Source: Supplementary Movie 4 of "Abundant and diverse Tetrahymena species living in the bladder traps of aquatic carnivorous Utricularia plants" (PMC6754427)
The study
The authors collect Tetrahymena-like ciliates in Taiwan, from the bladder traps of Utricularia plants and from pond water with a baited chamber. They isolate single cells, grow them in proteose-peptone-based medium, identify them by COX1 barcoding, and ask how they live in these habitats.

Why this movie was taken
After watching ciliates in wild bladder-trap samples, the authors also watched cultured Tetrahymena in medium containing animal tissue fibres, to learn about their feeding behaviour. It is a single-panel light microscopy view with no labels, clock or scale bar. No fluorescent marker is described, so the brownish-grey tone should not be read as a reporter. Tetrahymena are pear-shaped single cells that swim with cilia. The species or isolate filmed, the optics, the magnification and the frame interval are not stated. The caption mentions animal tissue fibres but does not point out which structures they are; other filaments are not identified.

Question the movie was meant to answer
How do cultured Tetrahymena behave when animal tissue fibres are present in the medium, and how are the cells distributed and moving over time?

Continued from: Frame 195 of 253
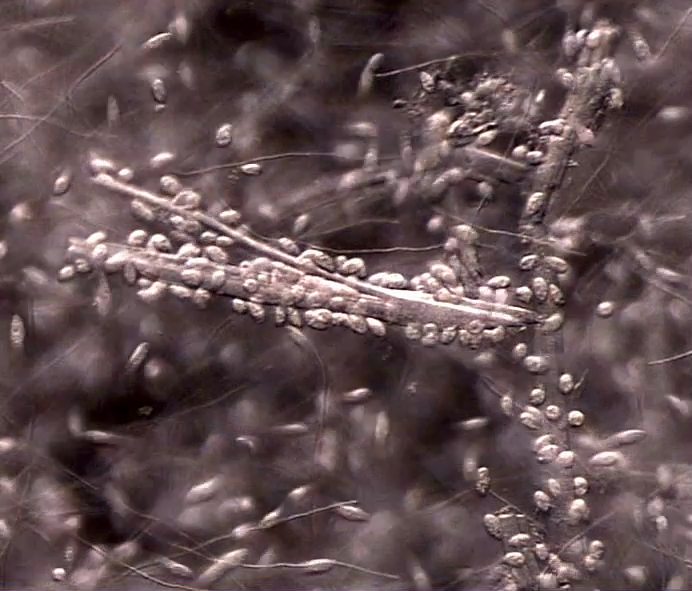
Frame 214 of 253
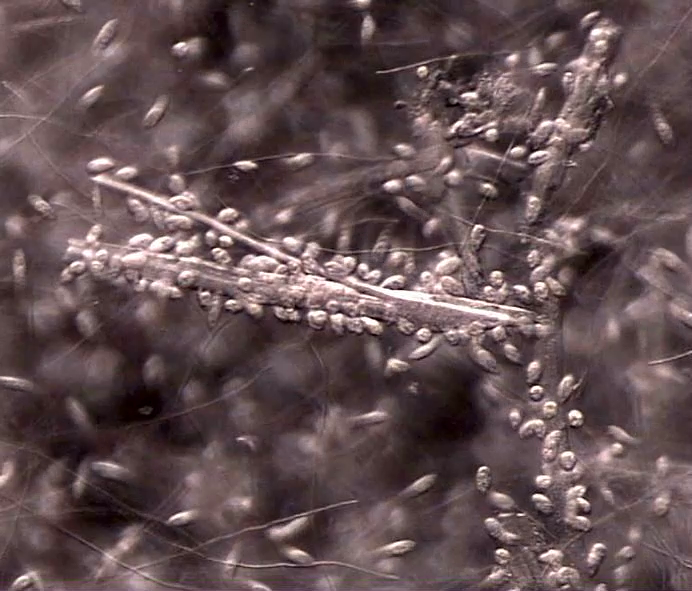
The *Tetrahymena* still reach the tissue by swimming, and they also use the thin filaments. The second of the two climbing cells continues along its own long axis to the lower edge of the outer bundle, where it can no longer be told from its neighbours. This is a probable arrival, though it is too blurred to confirm contact.

Above the pale fibre, a cell in open fluid drops to a thin filament and travels along it toward the junction, passing another cell that hardly moves beside the same filament. Thin surfaces can therefore perhaps guide or hold cells too, which weakens my first suggestion that surface alone may not be enough.

Exchange differs by site. The top of the upper strand loses many cells and shows smoother bare surface, while elongated cells now angle out beneath the inner lower row; these could be arriving or leaving. The lower strand stays occupied and the cell on the small side fibre remains. Food and surface-following both still explain the crowd, and ingestion remains unresolved.

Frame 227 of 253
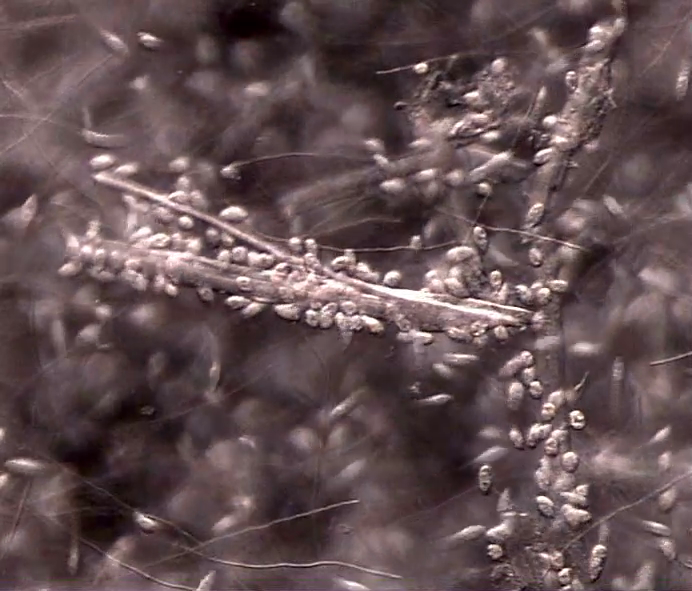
The *Tetrahymena* now appear to transfer directly from one piece of tissue to another. Of the elongated cells angled beneath the inner lower row, whose direction I could not tell, two now move away from the bundle toward the lower strand. One reaches the cells already there as a plump oval, then lengthens again beside them, and the other joins the same group, while a third heads into the fluid, leaving the row's underside clearer. Such short hops, probably powered by cilia, could explain why individual sites thin or fill without clear net change.

At the base of the short, stout fibre that rises from the bundle near the junction, cells pile into a mound that covers part of it, although overlap in depth may exaggerate the gain; a cell at its tip stays. The long resident on the thin side fibre of the lower strand also keeps its place. A newly visible cell pauses and pivots on the thin filament just above the bundle, further evidence that even narrow, sparsely occupied surfaces can retain cells.

Transfer fits sampling several food sites, but repeated surface encounters could also produce it, and ingestion remains unresolved.

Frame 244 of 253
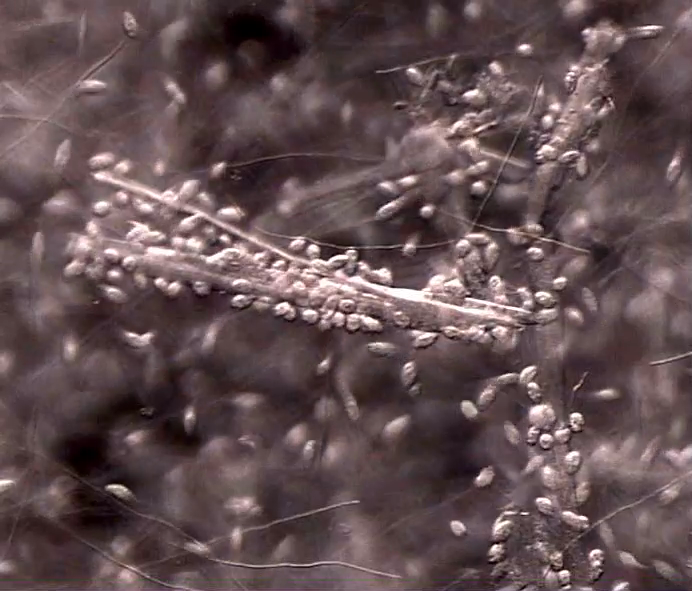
The *Tetrahymena* now show that a hop between pieces of tissue can be brief. Of the two cells that moved from the bundle to the lower strand, the one that had looked plump swings away and swims back into the fluid, while the other stays near the residents. Meanwhile an elongated cell comes in from open fluid, travels steadily along its own long axis and reaches the cells on the strand. There it overlaps others, and the group ends as a loose string leading off the strand, in which single cells can no longer be told apart with certainty.

At the tip of the small side fibre, the long resident turns from an upright oval to a small round profile and begins to lengthen again, another pivot in place. Movement along a surface is much slower than these swims: on the upper strand, an elongated cell creeps toward the junction and stops where the thin filament crosses, as expected if its outward-facing cilia press it to the tissue. The mound at the short, stout fibre separates into a flanking pair.

Beneath the row, an elongated cell holds nearly upright in the fluid beside a tiny speck while others pass, so even a small particle may detain one. Surface contact could thus explain some pauses without food. The tissue stays crowded, and ingestion remains unresolved.

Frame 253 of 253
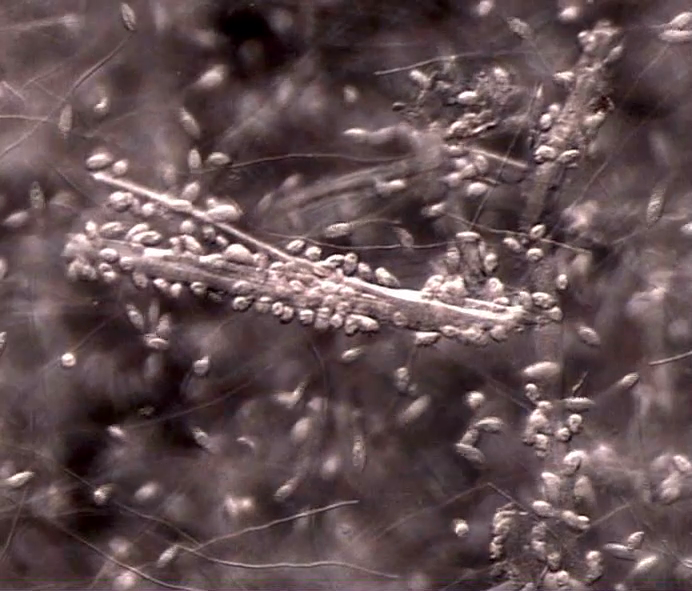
The *Tetrahymena* crowd lasts to the end, but its most persistent single resident lets go. The cell at the tip of the small side fibre, in place since the start, lengthens, stands upright and moves off along its own long axis, leaving the filament's tip bare. It probably joins cells in the fluid just off the lower strand. Even the longest stay seen was therefore reversible contact, not fixed attachment.

Nearby, one of the elongated cells strung out toward the strand swings away and meets an oval neighbour in a V. The departing resident and these cells then form an arc just off the strand; this spans larger steps in position, so identities are uncertain.

Above the bundle, an elongated cell leaves the ragged clump's side along its own long axis and levels out just above the thin filament, again consistent with surface-guided swimming. Residents still flank the short, stout fibre, and the upright cell by the tiny speck stays put.

Across the movie, occupancy persists while individual cells arrive, pivot, slide and leave, and no clear net build-up follows. Active swimming with local retention explains this best. Nutrients probably contribute, but surface contact and shelter could too, and ingestion is never resolved.

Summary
*Tetrahymena* swim with cilia, and here swimming combined with local, reversible retention keeps a crowd on what are probably the tissue fibres. Times are frame numbers because the frame interval is unknown. At frame 1 cells already line the bundle and the strands meeting it, so the initial gathering was not recorded. By frames 10–25 free swimmers move in different directions while many fibre cells shift or pivot in place, which argues against passive drift. Across eight frames the cell pattern on the bundle stays about twice as similar to itself as the pattern in the fluid (correlations about 0.6 and 0.3), so retention is real but far from permanent. Cells at the frayed tip thin out around frames 42–83, with one clear release by frame 83. Probable arrivals follow at frames 121, 180 and 214, and likely departures at 66 and 165. Two cells appear to hop from the bundle to the lower strand by 227, but one swims off again by about 238. The longest resident, on a side fibre of the lower strand, leaves around frames 246–248. Occupied sites thin and refill, yet the crowd persists at frame 253 without clear net build-up. Rounded outlines often become elongated before cells travel, so many are probably end-on views. Roughly half of the frames nearly repeat the one before, and large shared jumps occur at 127–128 and 142–143, so speeds and residence times cannot be measured.

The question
The movie answers this partly. It shows distribution and movement well: cells are concentrated along the bundle and lower strand throughout (frames 1, 66, 128, 180, 253), while more scattered cells swim in the surrounding fluid. Individuals pause, pivot, creep along surfaces, leave and arrive, most clearly at frames 66, 83, 180, 214–238 and 246–253. It does not show why they stay. Attraction to nutrients, surface contact and shelter all fit, and there is no tissue-free or inert-fibre comparison. In other work, *Tetrahymena* are attracted to proteose peptone [PMC3226668], but *T. pyriformis* also gathers on plain walls because of its shape and because cilia touching the wall nearly stop [PMC6284593]. The fibres themselves are not identified by the caption. Food-vacuole filling or tissue loss is never resolved, so feeding remains an inference.

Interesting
1. Residence varies greatly between neighbours: a cell at the tip of the lower strand's side fibre seems to stay from frame 1 to about 246 before leaving, while the tip visitor of frame 180 is gone by 195. This could reflect hunger, cell-cycle state or local food. Confidence is moderate, since replacement during time gaps is possible. Track marked fed and starved cells with timestamps.

2. Tissue surfaces are used unevenly: the middle of the upper strand often looks sparse while the bundle and lower strand stay crowded (66, 128, 253). Leaking nutrients or surface texture may differ. Confidence is moderate for the pattern and low for the cause. Compare fresh, washed and inert fibres, and add fluorescent particles or labelled tissue to follow uptake.

3. Cells also pause at thin filaments (214, 227), by a speck (234–253) and apparently in open fluid (128–165). Contact, or an intrinsic pause, may therefore slow cells without food. Confidence is low to moderate, because unseen surfaces may lie at other depths. Image in three dimensions with inert filaments in nutrient-free buffer.

